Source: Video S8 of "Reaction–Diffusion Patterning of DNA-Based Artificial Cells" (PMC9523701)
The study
The authors build membraneless artificial cells, spherical condensates self-assembled from cholesterol-tagged DNA junctions. They add free DNA "patterning strands" of different lengths, which compete for the same base strands fixed throughout the condensate, and follow where each binds. No living cells are involved.

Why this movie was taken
It is the zoomed-in view of a condensate given five patterning strands together, numbered by increasing length: p1 (16 nt), p3, p5, p7 and p8 (40 nt). Red is Alexa 594 on p1; green is Alexa 488 on both p5 and p8; p3 and p7 carry no dye, so they are dark. Excess strand in solution is not visible. Single-panel confocal equatorial section. The printed clock runs from 1 min 46 s to 1 h 34 min 22 s; time zero is strand addition. The frame interval is not stated. Scale bar 20 µm. The strand set is inferred from file order; the colours alone could also fit another set in the series.

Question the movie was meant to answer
How are the red, green and dark regions arranged inside the condensate, and does this arrangement change over time?

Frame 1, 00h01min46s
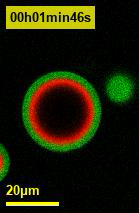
The condensate is a porous, membraneless network of cholesterol-tagged DNA junctions, and its interior carries fixed base strands that act as binding sites. Patterning strands enter from the surrounding solution and hybridise as they go. Short ones should diffuse through the mesh fastest and claim sites first. Longer ones follow more slowly but pair over more bases, so they can evict shorter strands, probably by toehold-mediated displacement. With five lengths competing, the experiment asks whether this race sorts them into concentric shells, and whether the shells last.

Less than two minutes after addition, the race is well under way in this roughly 30 µm condensate. Alexa 594-labelled p1 leads as a band about 3 µm wide, fading inward, as expected for a front still invading. Behind it, strands carrying Alexa 488 (p5, p8 or both) already hold the outermost few micrometres, where p1 is largely absent and has presumably been displaced. The unlabelled core is most likely still unoccupied base strands, although dark p3 or p7 would look the same. No dark shell separates p1 from the Alexa 488 zone, so p3 and p7 are not yet resolved. The small neighbour shows only Alexa 488, perhaps because it is cut near its cap.

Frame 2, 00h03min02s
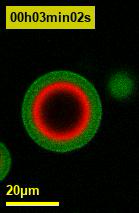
Longer strands keep evicting p1 from the outside in, while p1 rebinds deeper. Over 76 s the Alexa 488 shell thickens from nearly 3 to about 4 µm as p1's outer border retreats, and p1's leading edge also moves inward, shrinking the unlabelled core. Both borders therefore travel together, as expected of successive reaction-diffusion fronts. The p1 band widens only slightly, to about 3.5 µm, and keeps its brightness, probably because evicted p1 joins strand still arriving from solution and fills vacant sites ahead.

The Alexa 488 shell dims as it widens, and a thin surface rim just begins to separate from the zone inside it. One reading is that dark p7 (or p3) now shares its sites and that p8 is starting to replace p7 at the surface. However, the small neighbour dims even more, so display scaling, bleaching or focus drift could contribute. No distinct dark shell is resolved yet between p1 and the Alexa 488 zone, so p3's position remains unknown.

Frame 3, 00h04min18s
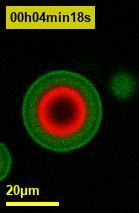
The shell carrying Alexa 488 is beginning to split into layers, the first sign that strands behind p1 are sorting by length. A brighter rim 1-2 µm deep now lines the surface, then a dimmer ring, then a slightly brighter inner zone. The simplest reading is p8 entering at the surface, dark p7 displaced just ahead of it and p5 further in, though shared dye makes this an inference. The cut-off neighbour also gains a bright rim, which bleaching alone would not produce.

Deeper in, p1's outer border retreats about 1.5 µm, but its leading edge advances nearly twice as far, so its band widens to over 4 µm. Evicted p1 is probably rebinding in ever smaller inner shells, each offering fewer vacant sites. The core gains a faint p1 signal, supporting the view that it was largely unoccupied. A thin dark seam outside p1 may be p3, but is barely resolved.

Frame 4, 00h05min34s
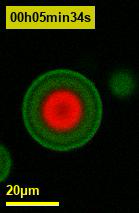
P1 has reached the centre of the condensate, turning its ring into a nearly filled core that is still slightly dimmer in the middle. This strongly supports the reading that the core held vacant base strands, since the short p1 should not readily evict longer dark strands. Meanwhile p1's outer border retreats another 2 µm, leaving it about 15 µm across. With few empty sites left ahead, evicted p1 can no longer simply rebind deeper, so more of it probably escapes outward into solution.

The outer layers are also sorting more clearly. The Alexa 488 rim thickens to about 2 µm, and the dim ring beneath it is darker and better defined, consistent with p8 advancing behind a band of dark p7. The inner Alexa 488 zone, probably p5, has moved inward behind p1 but is dimmer, perhaps from site-sharing, bleaching or display scaling.

The dark seam bordering p1 is now real, though blurred: the borders of p1 and the Alexa 488 zone, which overlapped at first, have pulled almost 1 µm apart. If two labelled strands simply replaced each other, they would leave no such gap, so a dark strand, most likely p3, is emerging between p1 and p5.

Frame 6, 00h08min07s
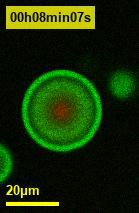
P1 is being expelled from its last refuge. It first finishes filling the centre while its outer border keeps closing in, shrinking it from about 15 to 10 µm across. Its signal then collapses within roughly a minute, leaving a faint, diffuse remnant. With no vacant sites left ahead, evicted p1 most likely diffuses out into solution, and a small central volume holds few sites to clear.

The dark seam around p1 widens as p1 retreats, to about 1.5 µm by 6 min 50 s, when the two labelled strands together fall some 40% short of full signal there. It then closes toward the centre, leaving a dim region around the p1 remnant with the inner Alexa 488 zone, probably p5, pressing in from outside. This fits p3 as a separate front that takes p1's sites ahead of p5, mixed into both neighbours rather than forming a sharp shell. At the surface, the presumed p8 rim thickens slightly to just over 2 µm, with the putative p7 ring still beneath it.

The sudden Alexa 488 brightening between the last two time points is display rescaling as p1 fades, because the condensate, its neighbours and the background noise all roughly double together.

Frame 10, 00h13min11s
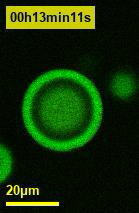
The race now moves down a length class: with nearly all p1 gone, p5 takes the centre and is already being squeezed from outside. The bright p1 remnant disappears within about a minute. Only a trace of Alexa 594, roughly a twentieth of the former p1 signal, lingers in the p5 zone and is missing from the p8 rim, so a few p1 strands probably remain among p5. The centre stays dim at first, with well under half the rim's Alexa 488 at 9 min 23 s, then fills over about two and a half minutes until the core is nearly uniform. With p1 already cleared, that points to dark p3 briefly holding most central sites before p5 evicted it.

The putative p7 ring widens from about 2 to 4 µm and darkens, while the p5 core shrinks from roughly 22 to 16 µm across. The p8 rim thickens only from just over 2 to about 3.3 µm, so the p7-p5 border travels two to three times as far as the p8-p7 border, as expected if the shorter p7 diffuses faster. The condensate keeps its size, so strands are exchanging on a stable scaffold. The core levels off at about two-thirds of the rim's brightness, perhaps because p5 shares its sites with dark strands.

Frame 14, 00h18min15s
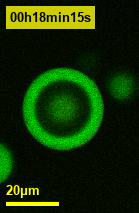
P7 now continues to displace p5 from the outside in, while p8 follows more slowly behind it. Over five minutes the presumed p5 core shrinks from about 16 to 9.5 µm across, losing roughly 80% of its volume, and the p8 rim thickens from about 3.3 to 4.5 µm. The putative p7 ring between them therefore widens to about 6 µm. The trace of p1 in the core retreats with p5, as expected if p7 evicts both.

The core brightens very slightly at first and ends a little dimmer, so evicted p5 is not accumulating there. As with p1 earlier, it probably finds no vacant sites ahead and diffuses out through the p7 and p8 layers into solution. The p8-p7 border stays sharp, whereas p5 grades gradually into the dark ring. That gradient perhaps means p7 and p5 are mixed over a broad exchange zone.

The partly visible neighbour loses its dark interior, consistent with p8 spreading through it, though only its edge is in view. The main condensate keeps its size, so the scaffold remains intact during this exchange.

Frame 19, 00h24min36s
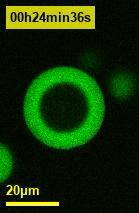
P7 now appears to have evicted the last p5, so the five-strand contest has probably come down to two layers: a p8 shell around a dark p7 core. The remaining Alexa 488 signal in the centre shrinks and fades over about five minutes, and only a bare trace is left by 23 min. The last trace of p1 in the core fades with it. Because the p8 shell keeps its brightness, bleaching is an unlikely cause. The core dims throughout as it shrinks, which supports p7 and p5 mixing over a broad exchange zone. Evicted p5 most likely leaves through the outer layers, as p1 did. The core probably remains occupied, since losing p5 there requires a competitor, but p7 itself is unseen.

p8 meanwhile thickens from roughly 4.5 to 6 µm behind a fairly sharp border, leaving a dark core about 18.5 µm across. The shell already fills over three-quarters of the condensate's volume, whose overall size is unchanged. The slow inward advance suggests that p8 is still displacing p7, so this two-layer arrangement is probably transient too.

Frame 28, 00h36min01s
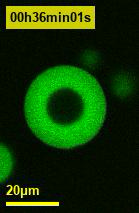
P8 keeps displacing p7 from the outside in, so the p8 shell around a dark p7 core is a moving front, not a settled pattern. Over about 11 minutes the Alexa 488 shell thickens from roughly 6 to more than 8 µm, and the core narrows from about 18 to 14 µm, losing over half its volume. The shell stays about evenly bright up to a fairly sharp border, as expected if p8 nearly saturates the sites before advancing.

The border moves steadily at about 0.2 µm per minute, without the clear slowing expected of diffusion into a flat slab. The spherical shape probably offsets the longer path: each deeper micrometre holds fewer sites to convert. No Alexa 488 returns to the core, consistent with p5 having left.

Displaced p7 presumably leaves through the shell, but it is unseen. The condensate's size barely changes, so its scaffold still tolerates the exchange.

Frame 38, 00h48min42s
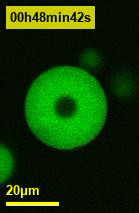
P8 keeps converting the condensate from the outside in, leaving dark p7 only a small central refuge. Over about 13 minutes the Alexa 488 shell thickens from 8.5 to nearly 12 µm, and the core shrinks from roughly 14 to 8 µm across. That removes over 80% of its volume, so p7 probably keeps less than 2% of the condensate.

The border advances at 0.2-0.25 µm per minute, slightly faster at the end. This fits a diffusion-limited front closing on a sphere's centre: p8 must cross a thicker shell, but the surface left to convert shrinks faster. It also suggests p8 in solution is not running out, since depletion should slow the front.

The core stays round and centred, as expected for even supply from all sides. It looks slightly less dark at the end, perhaps from p8 entering or out-of-focus shell light. The condensate's size barely changes.

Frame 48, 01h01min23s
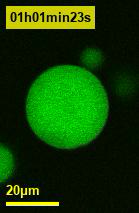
P8 now takes the last of the condensate, evicting p7 from its central refuge and ending the succession of layers. The dark p7 core shrinks from about 8 to 4.5 µm across by 54 min, persists as a faint spot near 57.5 min, and is essentially gone by about 59 min. Its border speeds up from 0.2-0.25 to at least 0.3 µm per minute. That supports a diffusion-limited front closing on a sphere's centre, where very few sites remain to convert. The core also brightens as it shrinks, probably because the front has a finite width, although out-of-focus shell light would blur so small a core.

The centre now matches the former shell in Alexa 488 signal, so p8 probably holds nearly all accessible sites, although a small residue of dark p7 would be invisible. The layers were therefore transient. Uniform p8 is the expected equilibrium, since the longest strand pairs most strongly. The scaffold keeps its size throughout.

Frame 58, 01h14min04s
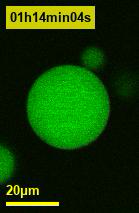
The condensate shows no further change for almost 13 minutes, which suggests the strand competition has run to its end. Alexa 488 stays evenly spread from edge to centre, apart from frame-to-frame flicker. No dark p7 region reopens, no p1 signal returns and no new layer enters from the surface. While p8 was still advancing, its border would have moved about 3 µm in this time, so this stillness is not just slow progress.

This supports uniform p8 as the stable end state. Once the strand with the longest pairing fills the sites, shorter strands in solution have little chance of reclaiming them. Exchange of one p8 for another could continue unseen, and because p5 carries the same dye, p8's identity rests on the order of the fronts. The condensate keeps its roughly 31 µm diameter, so its scaffold outlasts the pattern it hosted.

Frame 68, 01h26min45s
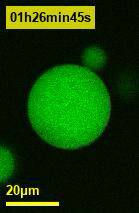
The uniform state simply persists, now nearly 28 minutes after the last dark core disappeared, longer than the 23 minutes or so that p8 took to clear the final 14 µm of p7. Alexa 488 still fills the condensate from edge to centre, with only frame-to-frame flicker and no returning p1 signal, dark shell or inward-moving front. The signal does not fall steadily, so any net loss of p8 or bleaching is too small to see here. This strengthens the case that p8 is held stably and that layering existed only while strands of different lengths were still exchanging.

The DNA network also stays intact, keeping its round outline and roughly 31 µm diameter. The small neighbour remains a separate body beside it with no visible fusion. That would fit a network that relaxes slowly, but the two may not truly touch, because the neighbour is probably cut away from its equator.

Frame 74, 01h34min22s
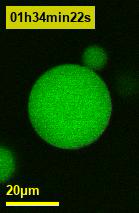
The condensate stays uniformly filled with Alexa 488 to the end of the recording, about 35 minutes after the last dark core vanished. No layer re-forms, no p1 signal returns, and the DNA network keeps its roughly 31 µm diameter, so p8 probably still holds nearly all accessible sites. Stillness alone cannot separate true equilibrium from p8 being bound too tightly to leave on this timescale, though the longest pairing would favour both.

Over the whole movie, then, the concentric arrangement was a stage in a race. Faster, shorter strands occupied the interior first, and longer ones replaced them from the surface inward. Nearly all p1 was gone by about 9.5 minutes, the presumed p5 by about 23 and dark p7 by about 59, while p3 showed only as a blurred dark zone that followed p1 to the centre and yielded to p5 by about 12 minutes. The pattern lasted only while slower, stronger-binding strands were still arriving; the scaffold itself outlived it.

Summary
The condensate is a porous network of cholesterol-tagged DNA junctions with fixed base strands. Patterning strands diffuse in and compete: short ones spread first, while longer ones probably evict them through toehold-mediated displacement.

By 1 min 46 s, p1 formed a band around a largely vacant core, with Alexa 488 strands outside it. p1 filled the centre soon after 5 min 34 s, when the outer region had sorted into a presumed p8 rim, a dark p7 ring and a p5 zone. A blurred dark zone, most likely p3, opened between p1 and p5. Nearly all p1 was expelled by about 9.5 min. The centre was then dim, probably holding p3, until presumed p5 filled it by about 12 min. p5 was cleared by about 23 min, together with a last trace of p1, leaving a p8 shell around a dark core, probably p7. p8 advanced inward at roughly 0.2 µm per minute, faster near the end, and filled the condensate by about 59 min.

Nothing then changed in the pattern until 1 h 34 min. The scaffold outlived its layers, which existed only while slower, stronger-binding strands were still displacing faster ones.

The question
The regions are concentric, and the arrangement changes continuously before becoming uniform. At 1 min 46 s, Alexa 488 surrounds a p1 band and an unlabelled core. At 5 min 34 s, an Alexa 488 rim, a dark ring, an inner Alexa 488 zone and a thin, blurred dark seam surround p1. At 24 min 36 s, only an Alexa 488 shell and a dark core remain. At 1 h 01 min 23 s and 1 h 34 min 22 s, Alexa 488 is uniform.

The movie answers clearly for the labelled and dark regions, but only partly for individual strands. The strand set itself is well supported, because this same condensate appears at the same clock times in the wide view captioned p1, p3, p5, p7 and p8. However, p5 and p8 share a dye, and p3 and p7 are inferred from darkness.

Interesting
1. The condensate's outline grows slightly, from about 30.5 µm across before 25 min to 31.5 µm at the end, but this is probably not swelling. In the wide view, the sections of large condensates grow by 1-4% while those of many small ones shrink, as expected if the focal plane slowly rises past spheres resting on a floor. Confidence is moderate. Z-stacks with p1 alone, p8 alone and no strand would settle whether any swelling is hidden beneath the drift.

2. The p8 front behaves like a diffusion-limited "shrinking core". From 20 min, its position follows that law closely and predicts filling at about 56 min, near the observed 55-59, whereas a constant-speed front would need about 65. In the wide view, eleven condensates 20-31 µm across clear at 25-55 min, with times scaling roughly as radius to the power 1.9; diffusion predicts 2 and a reaction-limited front 1. Confidence is fairly high. Changing p8 concentration should shift all times by the same factor.

3. p3 leaves a real but blurred zone. The gap between p1 and p5 is absent at 3 min, then widens to about 1.5 µm by 6 min 50 s, and the same trend appears in other condensates. The gap never goes fully dark, so p3 is probably mixed with p1 and p5. Confidence is moderate. Labelling p3 with a third dye would show its share directly.

